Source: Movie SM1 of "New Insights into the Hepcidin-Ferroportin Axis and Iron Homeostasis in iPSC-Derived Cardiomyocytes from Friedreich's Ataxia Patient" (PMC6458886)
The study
The authors differentiate human induced pluripotent stem cells (iPSCs) from one healthy control subject and one Friedreich's ataxia patient into cardiomyocytes by the GiWi method, and use these cells as a model to study how heart cells handle iron.

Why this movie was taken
It is part of the basic description of the differentiated cultures. It shows the control (CTR) culture, derived from the healthy subject's iPSCs (Coriell line GM23280*A); a companion movie shows the patient-derived culture. It is a single-panel view that appears to be ordinary transmitted light, with no fluorescent marker described, so colours and dark or bright areas do not report any labelled protein. No drug treatment is mentioned. The day of differentiation, magnification, frame interval and scale are not given, and no clock or scale bar is visible in the frames supplied.

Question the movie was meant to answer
What activity, if any, do the cells in the control culture show, where in the field is it, and how do different areas compare in timing?

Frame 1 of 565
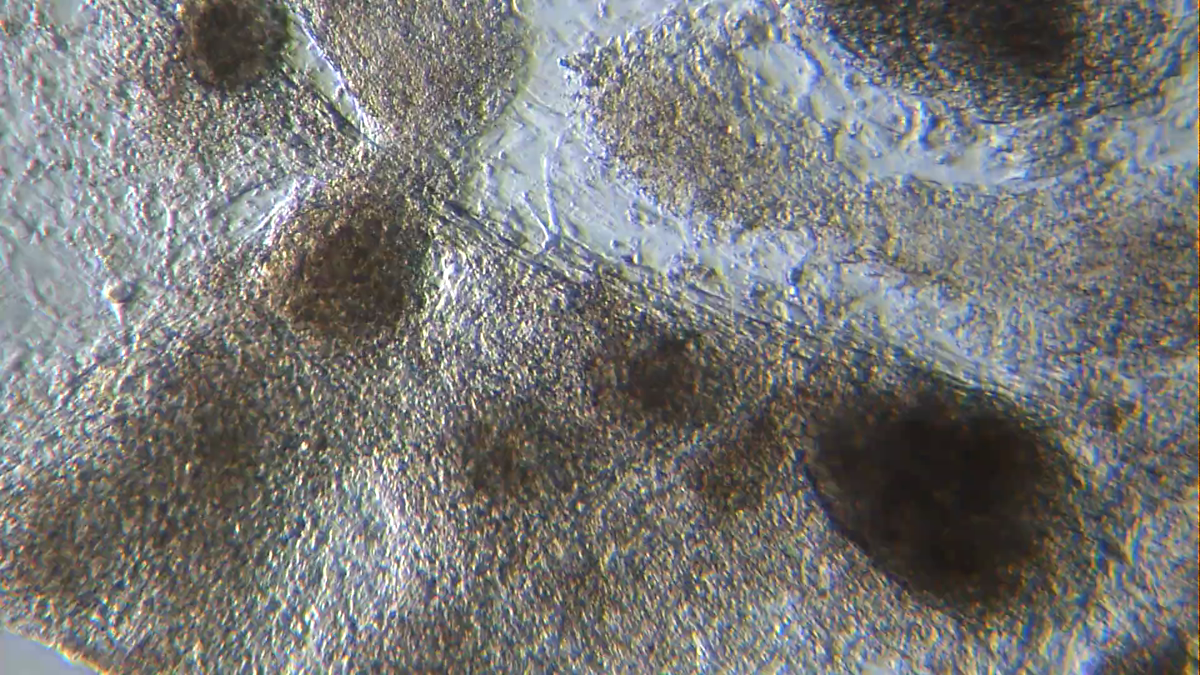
The healthy-donor iPSCs have built an uneven sheet of tissue in which multilayered mounds sit within a continuous granular mat, joined by taut cords and bordered by thin ground where single flattened or spindle-shaped cells, probably stromal, can be made out. The mounds are dark because piled-up cells block and scatter light, so their darkness says nothing about iron or identity. In GiWi differentiation, GSK3 inhibition first activates Wnt signalling to drive cells to mesoderm, then Wnt inhibition steers them to a cardiac fate, usually leaving some non-muscle cells.

In cardiomyocytes from other work, spontaneous depolarisation opens L-type calcium channels, calcium release from the sarcoplasmic reticulum adds to that entry, and myosin pulls on actin until SERCA and sodium-calcium exchange clear the calcium. Gap junctions pass the excitation on, so connected tissue tends to beat together, while gaps or non-muscle barriers can leave regions with separate rhythms.

The movie asks which areas move, and whether they move together. This frame cannot tell contraction from rest. The aligned strands running from the mound beside the thin area along the sheet's edge suggest tissue under tension, and they could carry pull passively, so movement in a neighbour need not mean that it contracts itself.

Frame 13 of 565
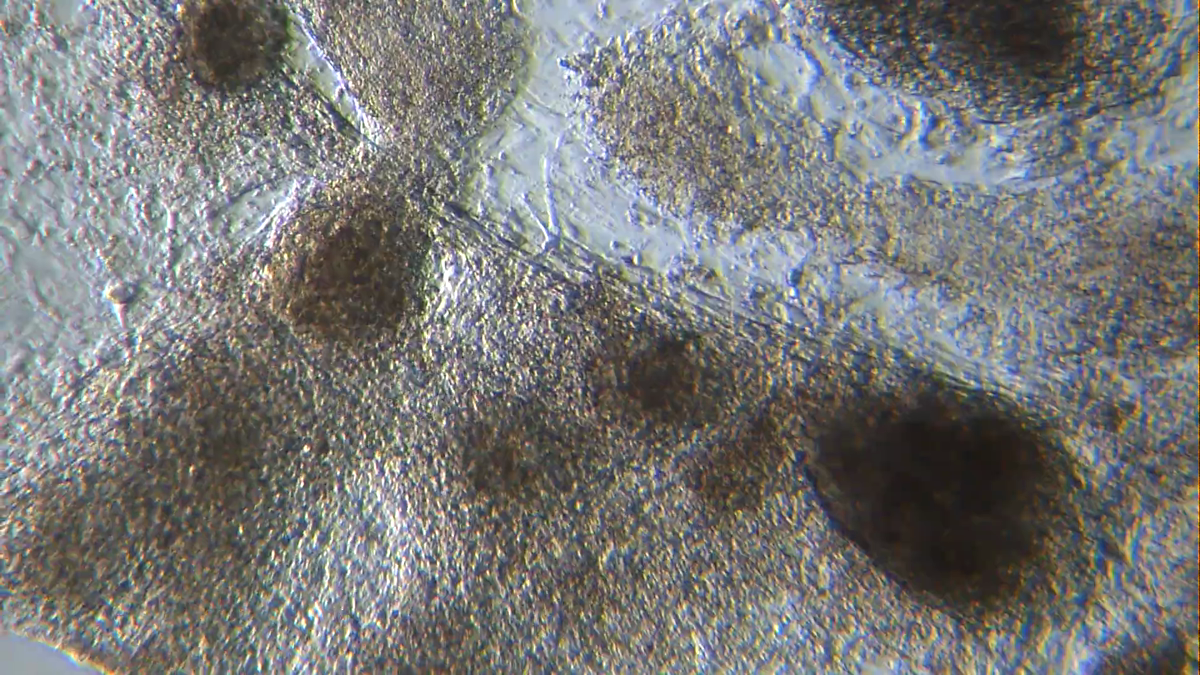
The left-hand mat, beside the rounded mound at the sheet's narrow junction, has begun to contract. Its cells hold position through frame 11 and first shift at 12; by 13 its core and inner margin have already lost roughly 3–5% of their projected area, and its outer end is being drawn inward. The corded sheet edge beside the largest mound also stirs, less than half as far, while the largest mound's dark body and the lobe across the thin ground barely move. Such local shortening argues against movement of the whole dish, and the sudden start after rest fits excitation-contraction coupling better than crawling, which would drift gradually.

An action potential has probably spread through gap-junction-coupled cardiomyocytes, so that calcium release engages their sarcomeres almost together. The shortening cells would also drag attached non-muscle cells, which may explain the slight shift of the stalked cell at the mat's border, so the moving area need not be all muscle.

Only the onset is visible. Recoil to the resting position, and then repetition, would establish beating; neither the pacemaker site nor a rhythm can be read yet.

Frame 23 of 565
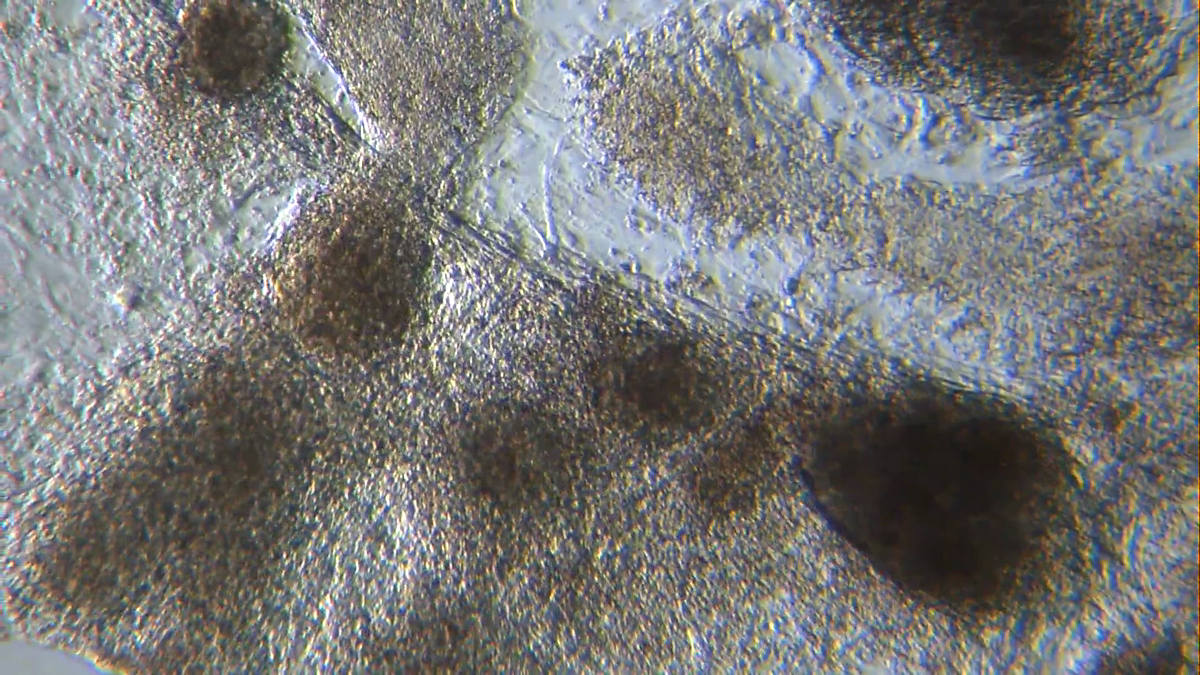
The left-hand mat has finished shortening and holds its contracted state, and contraction now probably involves much of the sheet. The mat's outer end is nine-tenths drawn in by frame 18 and then nearly stops. The mat loses about 8% of its projected area, but the granular tissue between it and the small central mounds loses about 13%, and tissue around those mounds and along the cords about 5–6%. Tissue merely dragged by a shortening neighbour should be stretched, as the thin layer beside the mat (about 4%) and the thin ground outside the cords (about 9%) are. The central cells therefore probably shorten themselves, travelling little because they are pulled from both sides.

Shortening is half complete in the mat's core near frame 13 but along the cords only near 15, which fits excitation spreading from the mat's side, though stiffness could also delay it.

The junction mound narrows and lengthens without losing area, and the stalked cell tilts, so both are probably pulled. The lobe across the thin ground moves about a tenth as far as the mat and stretches. The dark mound beyond it, at the field's far edge, tightens slightly by itself. Recoil has not begun, so a full beat is still unproven.

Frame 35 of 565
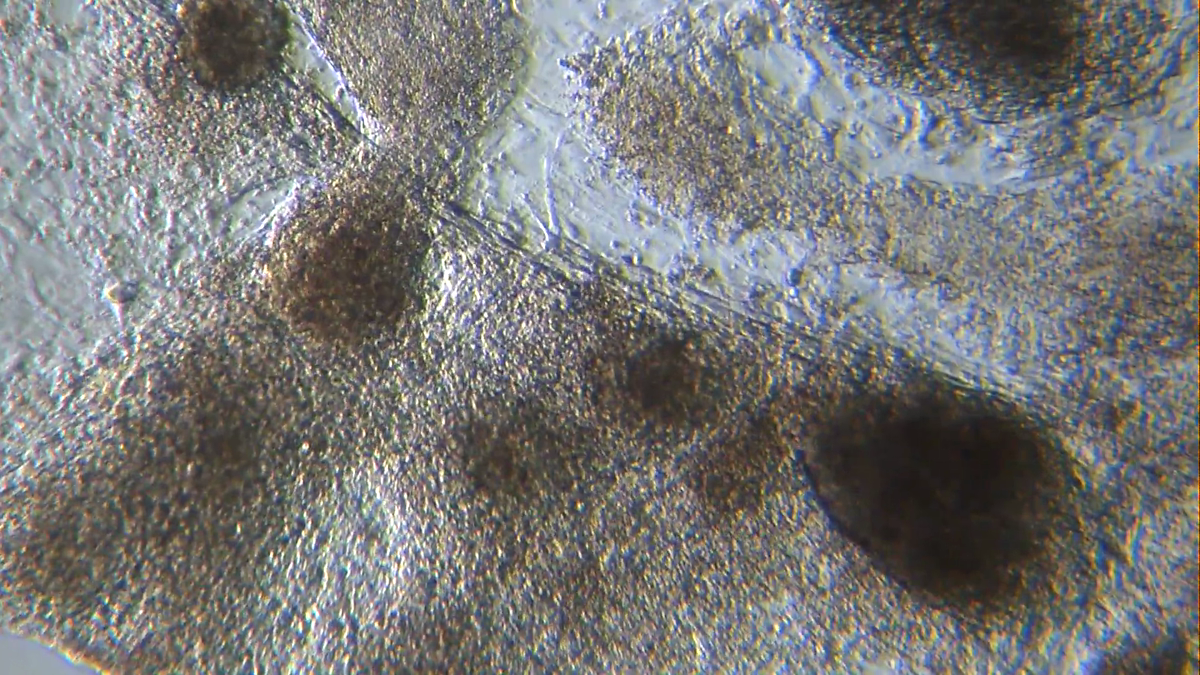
The left-hand mat relaxes, completing one full contraction cycle. Its cells hold their shortened state until about frame 27, are half re-extended near 30, and then slow, with some 7% of the shortening left at 35. This reversal supports a heartbeat-like twitch over crawling or a lasting contracture. As calcium is probably pumped back by SERCA and extruded by sodium-calcium exchange, myosin would lose its access to actin, and titin and the stretched matrix could then re-extend the tissue.

The central tissue and the corded edge beside the largest mound regain their area in the same few frames, while the largest mound's dark body barely changes. The junction mound broadens and the stalked cell returns upright, as expected if both were pulled passively.

The dark mound at the field's far edge lets go first, half relaxed near frame 26 while the mat is still mostly shortened. A mound simply towed by the mat should have followed it, so this one probably contains its own contracting cells with a shorter twitch. A repeat is still needed to show rhythm.

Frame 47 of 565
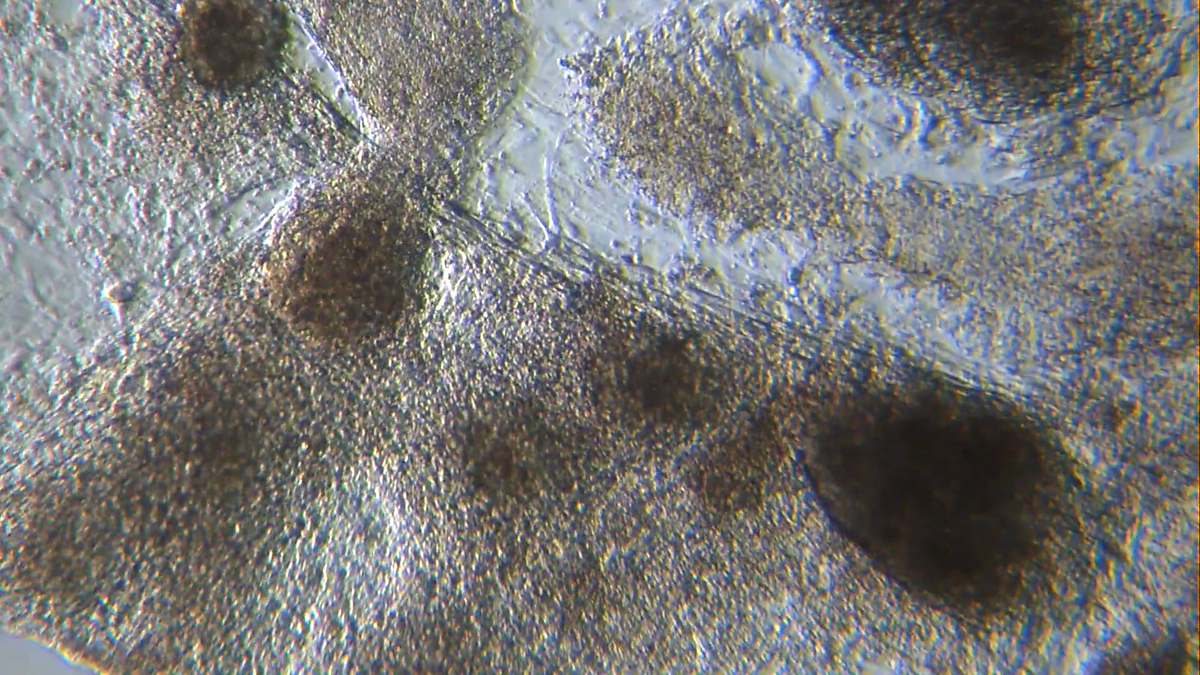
The left-hand mat is now resting between contractions. Its last few percent of shortening fades slowly across the interval, from about 7% of the twitch at frame 35 to about 1% at 47, and the junction mound and upright stalked cell settle with it. Recoil is then essentially complete, and the twitch has left no residual shortening.

Mechanical stillness need not mean electrical silence. Other iPSC-derived cardiomyocytes have almost no inward-rectifier potassium current to hold them at rest (PMC4315032), and pacemaker current helps drive spontaneous beating in stem-cell-derived cardiomyocytes (PMC3477113), so the membrane can drift toward threshold without moving sarcomeres. That is probably happening in some cells here, but it cannot be seen.

The central mounds, the largest mound, the lobe across the thin ground and the far-edge mound are also still, so no region beats in the mat's pause. This weakly favours shared excitation or passive pulling over an independent rhythm in the neighbours. No second beat has begun, so any cycle must last more than about 34 frames from the onset near frame 12.

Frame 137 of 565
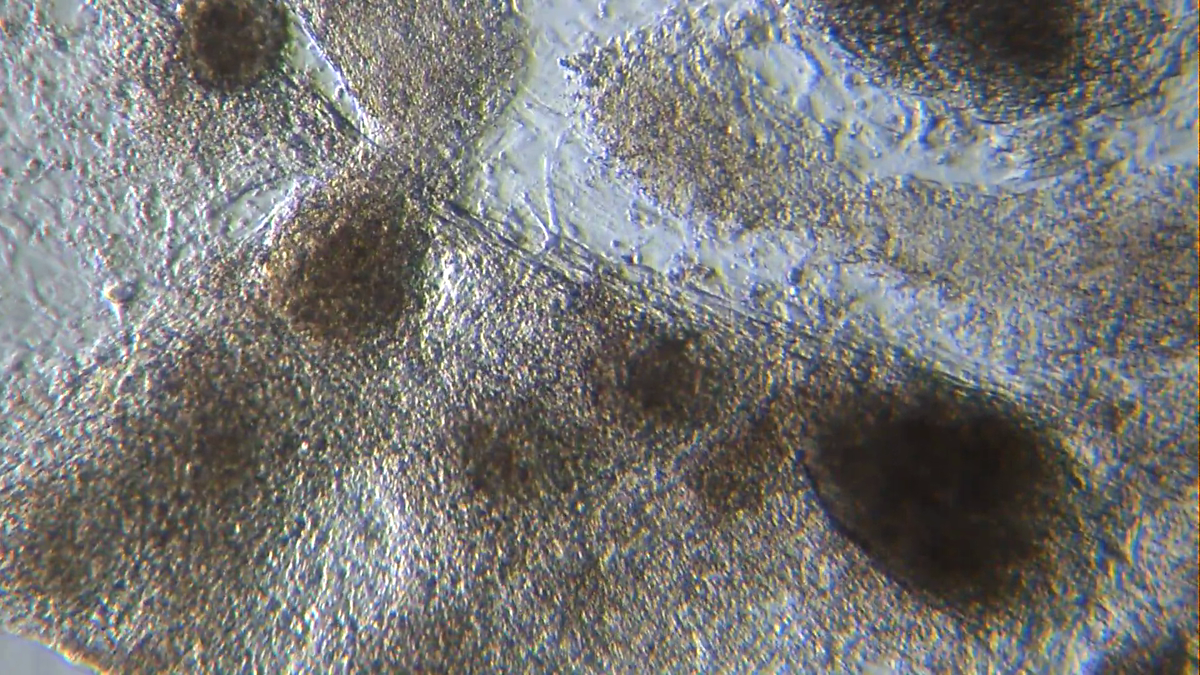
The left-hand mat contracts twice more, supplying the repeats needed to call this spontaneous beating. Shortening begins near frames 59 and 105, giving cycles of about 47 and 46 frames from the first onset. In the second of these beats its cells stay drawn in at 114 and 120, are largely re-extended by 125 and settle by about 131. Its coupled cardiomyocytes probably reach threshold repeatedly and reload their sarcoplasmic reticulum with calcium between beats.

The rest of the sheet repeats its part as well. The tissue between the mat and the central mounds again compacts most, shortening in the mat's core again comes a frame or two before that along the cords, and the thin ground stretches. The far-edge mound tightens with each beat and again relaxes about four frames ahead of the mat. A fixed one-to-one relation between these regions favours a shared trigger over separate pacemakers.

The tissue at frame 137 closely matches its resting form at frame 47, so beating has left no visible contracture, detachment or remodelling. The pacemaker site remains unresolved.

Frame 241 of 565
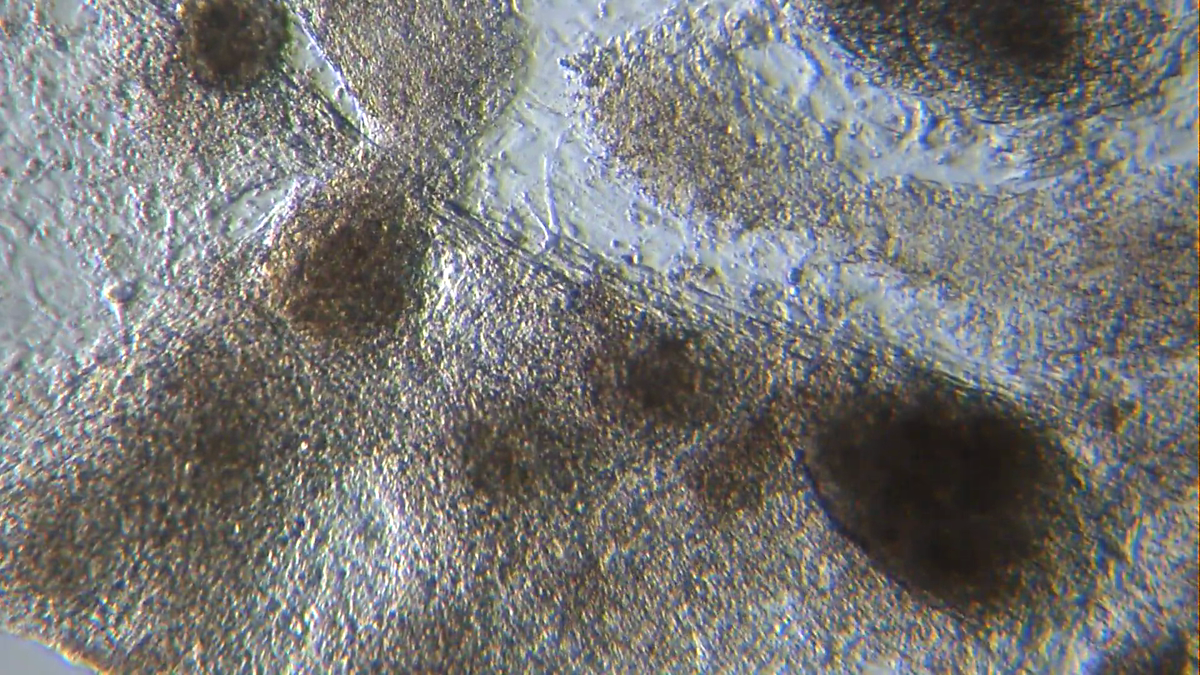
The left-hand mat keeps beating with the same course and extent, so its cardiomyocytes are sustaining stable spontaneous activity. Contractions begin near frames 151 and 198, and the cycle stays at 46 to 47 frames with no beat missed. In the second, its cells are already more than half shortened by 201, are drawn in at 207 and 212, are mostly re-extended by 218 and nearly still by 229.

The main recoil is almost as fast as the shortening: the mat takes about 6 frames to draw in and 7 to let go, and only the last tenth of re-extension drags on for many frames. Calcium removal and crossbridge detachment are therefore probably brisk for most of the twitch, with residual calcium or viscous tissue slowing its end.

The central tissue, corded edge and far-edge mound contract once per mat beat in their usual order, while the junction mound, stalked cell and separated lobe are pulled along. The resting tissue matches frame 137, which suggests each beat relaxes fully.

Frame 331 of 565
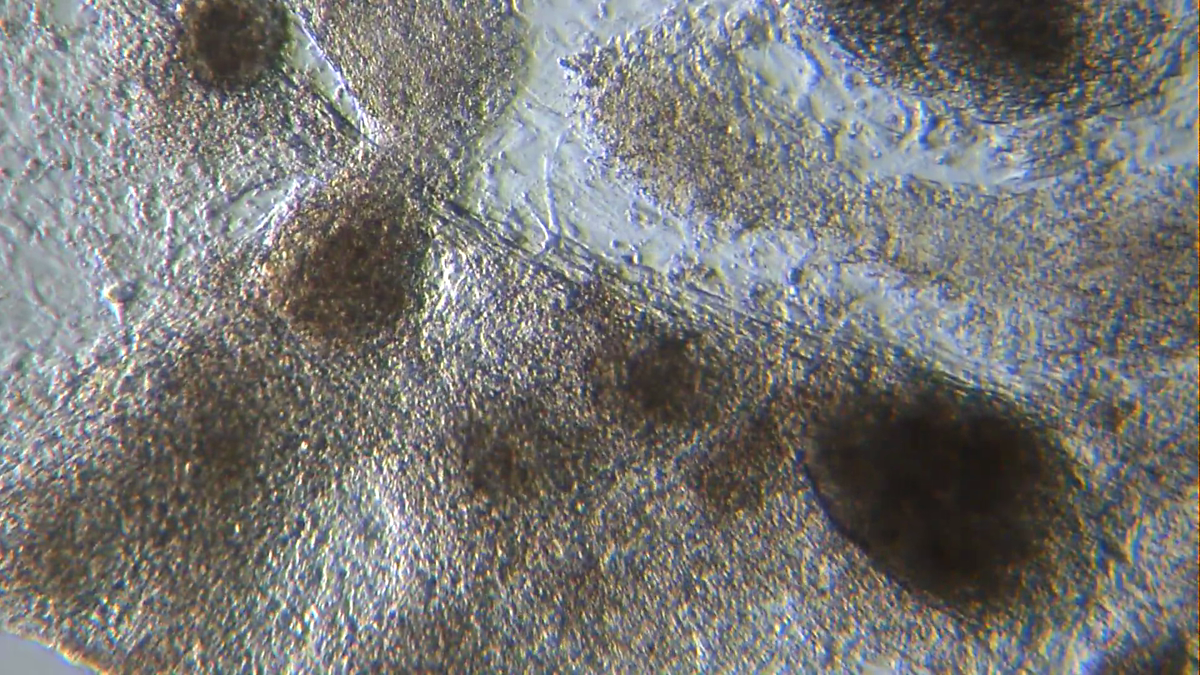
The left-hand mat is still beating with the same timing and extent, so its cardiomyocytes show no visible fatigue, arrest or build-up of residual tension. Beats begin near frames 245 and 291, again 46 to 47 frames apart. In the second, its cells have just begun to move at 291, are nearly fully drawn in by 297, fully so at 303, already well into recoil at 308, and mostly re-extended by 314. That steadiness suggests one dominant pacemaker region capturing the coupled cells, though where it lies remains hidden.

The tissue spends about a third of the cycle more than half shortened and about half of it within a tenth of rest, a pause that probably allows sarcoplasmic reticulum refilling and calcium channel recovery.

The central tissue and the corded edge beside the largest mound compact with each beat, and the junction mound and stalked cell follow. The largest mound's dark body barely deforms; it could be non-muscle, uncoupled, or too thick or stiff to reveal weak contraction.

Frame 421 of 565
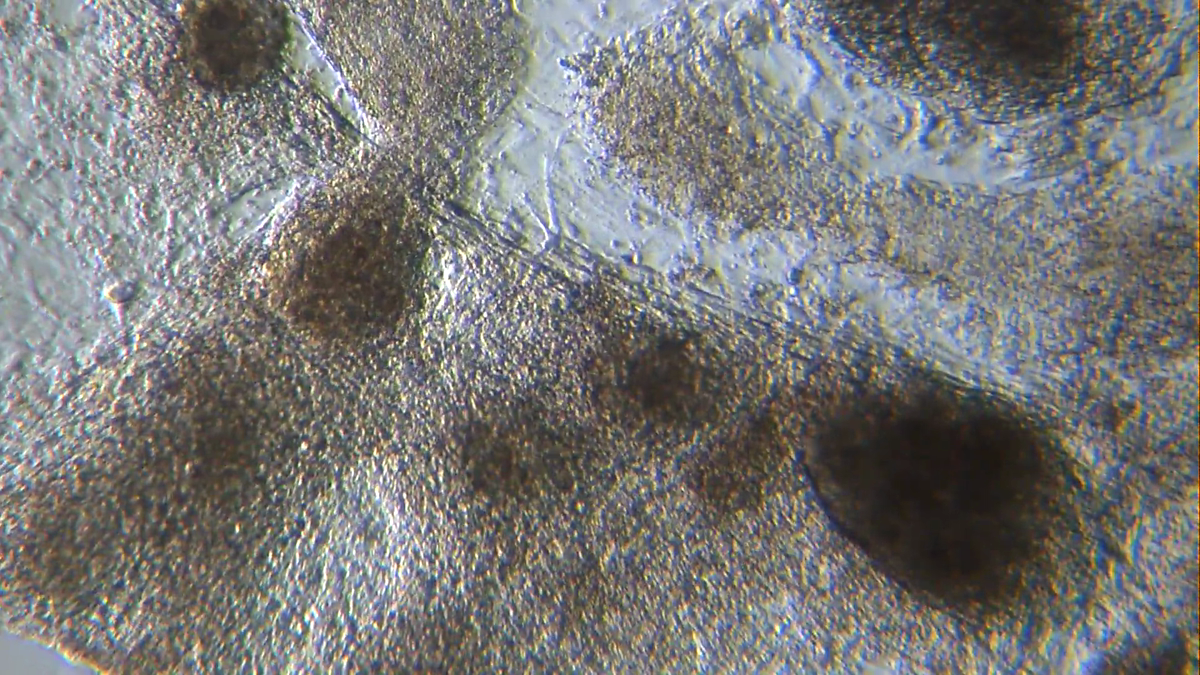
The left-hand mat is still beating unchanged, so its cardiomyocytes keep matching calcium release with calcium removal and relax fully each time. Beats begin near frames 337 and 384, 46 to 47 frames apart. In the second, its cells are well over half shortened by 387, stay drawn in at 392 and 398, are mostly re-extended by 404 and nearly still from 409.

Crossbridge cycling and SERCA both consume ATP, so sustained relaxation probably reflects adequate energy supply. That makes this a useful functional baseline for frataxin-deficient cells, which in another study had smaller calcium transients and more variable beat intervals (PMC5472743), although motion alone measures neither mitochondrial function nor iron.

The central tissue and corded edge compact by the same few percent as before, the far-edge mound tightens once per beat, and the junction mound and stalked cell are pulled along, so the regions keep a one-to-one rhythm. At rest the tissue matches frame 331, showing no lasting contracture or detachment.

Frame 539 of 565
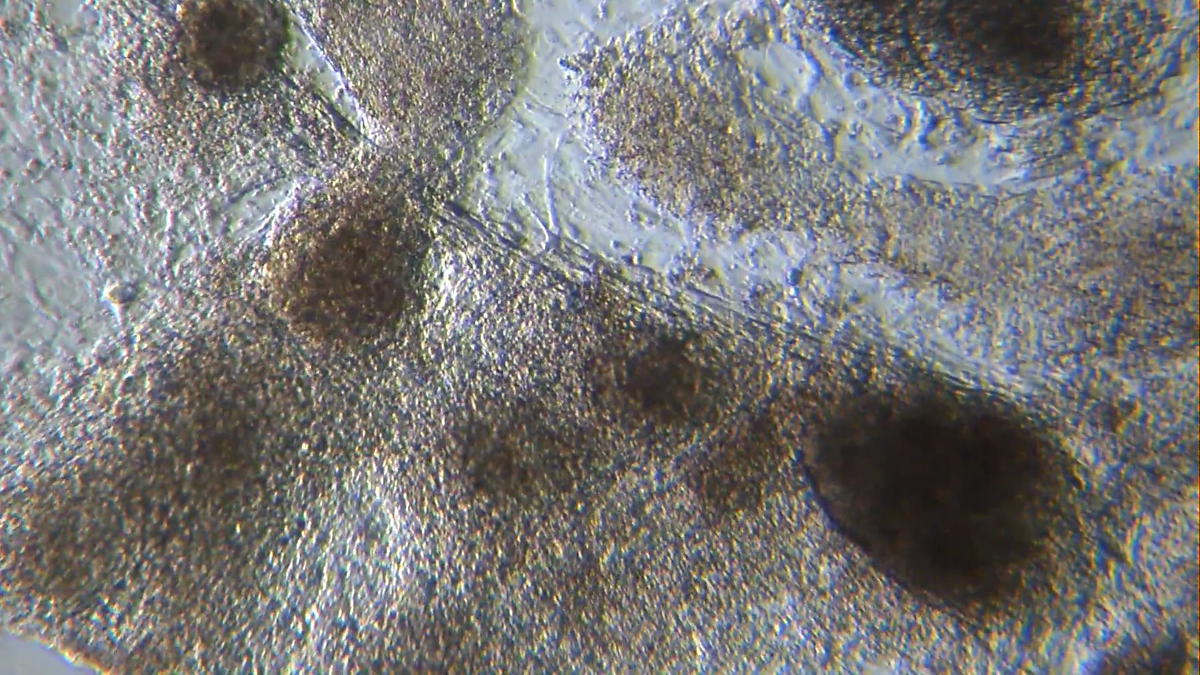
The left-hand mat keeps beating at the same strength while its pauses shorten. Contractions begin near frames 430, 473 and 513, so the cycles run 46, then 43, then 40 frames. In the last of these beats its cells are at rest at 510, more than half shortened by 516, drawn in at 522 and 527, and nearly at rest by 539.

Each twitch has the same extent and time course as before; only the still period between them is cut short. If the movie's timing is even, the pacemaker cells reached threshold sooner without changing the contraction itself. Small rate fluctuations are known in other iPSC-derived cardiomyocytes, but frames lost during rest would look identical.

The central tissue, corded edge and far-edge mound follow the shorter cycles beat for beat, which supports a shared trigger, and the junction mound and stalked cell are again pulled along. The resting tissue still matches frame 421, so the quicker cycle brings no visible contracture or detachment.

